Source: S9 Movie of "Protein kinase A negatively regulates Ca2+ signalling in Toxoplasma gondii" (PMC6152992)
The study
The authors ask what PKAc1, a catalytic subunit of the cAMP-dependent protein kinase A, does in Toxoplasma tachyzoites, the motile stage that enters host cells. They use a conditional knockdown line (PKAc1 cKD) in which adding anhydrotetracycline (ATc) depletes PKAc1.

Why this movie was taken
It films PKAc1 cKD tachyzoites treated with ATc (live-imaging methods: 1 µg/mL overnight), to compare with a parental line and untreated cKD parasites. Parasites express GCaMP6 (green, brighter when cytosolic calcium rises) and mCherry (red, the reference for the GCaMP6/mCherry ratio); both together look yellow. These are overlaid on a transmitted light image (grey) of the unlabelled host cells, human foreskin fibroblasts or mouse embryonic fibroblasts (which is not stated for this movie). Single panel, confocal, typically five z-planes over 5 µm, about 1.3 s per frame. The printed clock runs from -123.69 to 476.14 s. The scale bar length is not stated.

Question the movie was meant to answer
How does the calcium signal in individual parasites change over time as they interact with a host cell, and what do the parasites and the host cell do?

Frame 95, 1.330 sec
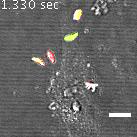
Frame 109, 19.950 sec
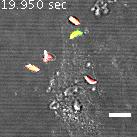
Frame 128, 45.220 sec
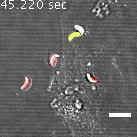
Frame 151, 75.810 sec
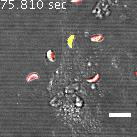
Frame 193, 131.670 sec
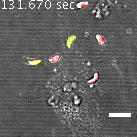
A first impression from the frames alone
One PKAc1-depleted parasite makes three long calcium plateaus that shorten, separated by similar gaps. Seen: GCaMP6 is high against mCherry for about 205, 150 and 60 s, with low intervals of about 25-30 s between. The high phases shorten while the gaps look alike. Inference: this looks more like a slow relaxation oscillator with a fixed recovery time than a stuck-on signal. PKAc1 loss may let the release drive restart instead of blocking clearance. The last phase follows uncovering, so a changed environment is an alternative cause of the shortening.

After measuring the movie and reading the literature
Three calcium highs; shared fixed timing not supported
One Toxoplasma parasite lacking the kinase PKAc1 really switches its calcium signal high three times with two equal dips, but the paper already plots this trace, its shortening appears in only 1 of the 4 parasites where it can be checked, and calcium re-rises occur almost only in parasites that leave the host cell.

A Toxoplasma parasite that enters a cell normally shuts its calcium signal off within seconds. The first reader saw one PKAc1-depleted parasite make three shortening highs with equal gaps and proposed a slow oscillator with a fixed recovery time.

The observation holds for that one parasite. Calcium turned on at about -13 s, outside the cell, fell at 198 s, rose at 222 s, fell at 375 s, rose at 399 s and was falling at 475 s, as the file ended. Highs last about 211, 153 and 76 s and both gaps 24 s. Red persists while green nearly vanishes, and unsaturated pixels agree. The movie exaggerates the dips, which in the paper reach about 30% of maximum, and the highs sag.

The general rule does not hold. Fig 5Cii is this trace, and S8 Fig shows 26 depleted parasites. By eye, 13 fall and rise again (11 clearly). Only four have two or more measurable gaps: about 20/15 s here, 45/80/90/135, 180/87 and 75/90 s elsewhere. No gap is shared. Highs shorten in sequence in 1 of 4, this one. Against my reading, gaps are similar within the parasite in 2 of 4, so a recovery time particular to each parasite is not excluded; longer recordings would be needed.

The re-rises track leaving the host. In S8 Fig they occur in 13 of 22 traces with an egress mark and 0 of 4 without. With DCCD, which mostly prevents exit, it is 0 of 15; without PLP-1, 2 clear of 12, both marked, and one noisy unmarked. In the 11 clear cases, 6 rises begin before or at the mark and 5 after. In our parasite the second rise starts about 30 s before the marked egress and collapse (255 s) and the third cycle is wholly after. Its three highs therefore cross three settings and should not be read as one series.

Control traces never re-rise: 0 of 20, 0 of 12 and 0 of 7. But those parasites do not leave either, so PKAc1 loss and exit cannot be separated, and four unmarked traces are few. None of five other movies repeats the pattern; S11's colours conflict with its plot and were set aside.

Seen: repeated highs, and their association with egress. Untested: the cause. cGMP signalling is plausible from the paper and later feedback work, but no inhibitor was used here. The paper plots this trace, says calcium 'varied greatly' and links egress to higher calcium at 100 s. What remains is a modest recount of published plots.

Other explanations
1. Relaxation oscillator with a fixed recovery time (first reader). For: equal gaps here (24/24 s) and near-equal gaps in one other of 4. Against: gaps from about 15 to 180 s between parasites, 45 to 135 s within one, and shortening in 1 of 4. Shared fixed interval: about 5%. Parasite-specific interval: about 15%, untested.
2. Failed shut-off alone, with release re-starting through cGMP/PKG whether or not the parasite leaves. For: the paper shows cGMP sensitisation; controls never re-rise. Against: 0 of 4 unmarked S8 traces and 0 of 15 DCCD traces re-rise. About 20%; mechanism untested.
3. Ordinary calcium changes of extracellular parasites explain the third high. For: it is wholly after exit, and maximum ratio in motile extracellular parasites does not differ significantly with ATc (S11 Fig). Against: those are extremes, not time courses. Compatible with the best explanation.
4. Focus, bleaching or mask artefact: below 3% (Fig 5Cii agrees).
5. One slowly decaying signal with dips: excluded; the ratio returns to 1.14 and green rises about tenfold.
6. Identity swap at frames 80-88: under 5% (Fig 5Ci marks the same cell). It would affect only the first onset.

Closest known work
PMC6152992 (source, opened): nearest. Same parasite, same trace, and the link between egress and higher calcium at 100 s. Left over: counts of re-rises and their timing against egress, which are my re-reading of its plots.
PMC9624417 (opened by keyword): calcium-cyclic nucleotide positive feedback in egress; a possible mechanism, not this timing.
PMC4850295 (opened by keyword): individual GCaMP parasites with asynchronous, variable calcium changes after compounds; no PKA depletion.
PMC5349149 (opened by keyword): GCaMP6s in tachyzoites; says reproducible oscillations during secretion and invasion could not be studied.
PMC6168857 (abstract in search only): calls Toxoplasma secretion regulated by calcium oscillations, so repeated rises are a known kind.
Jia and colleagues on PKA/PKG and egress: known only through the source's Discussion; not found by search.

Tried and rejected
Focus loss, saturation and bleaching as causes of the dips: rejected. Repeats in five movies: none.
Corrections to my first version: the re-rise count was 'about 8-10 of 26'; a closer count is 13 (11 clear). I had said neither equal gaps nor shortening recurs; one other parasite has similar gaps (75/90 s), so that is narrowed. I had put down re-firing to PKAc1 loss without noting that control parasites do not leave the host in these traces, so the comparison is confounded.
Limits: S8 Fig was read by eye, about 10 s accuracy. The S7-movie tracker leaves the invader after about frame 250; red is weak late in S10 and S12. In S11 I first tracked a neighbour, then retracked the invader: 0.0-0.16 throughout against about 70-95% in Fig 6Bii, so rendered colour is not comparable between movies and S11 is not used as negative evidence.

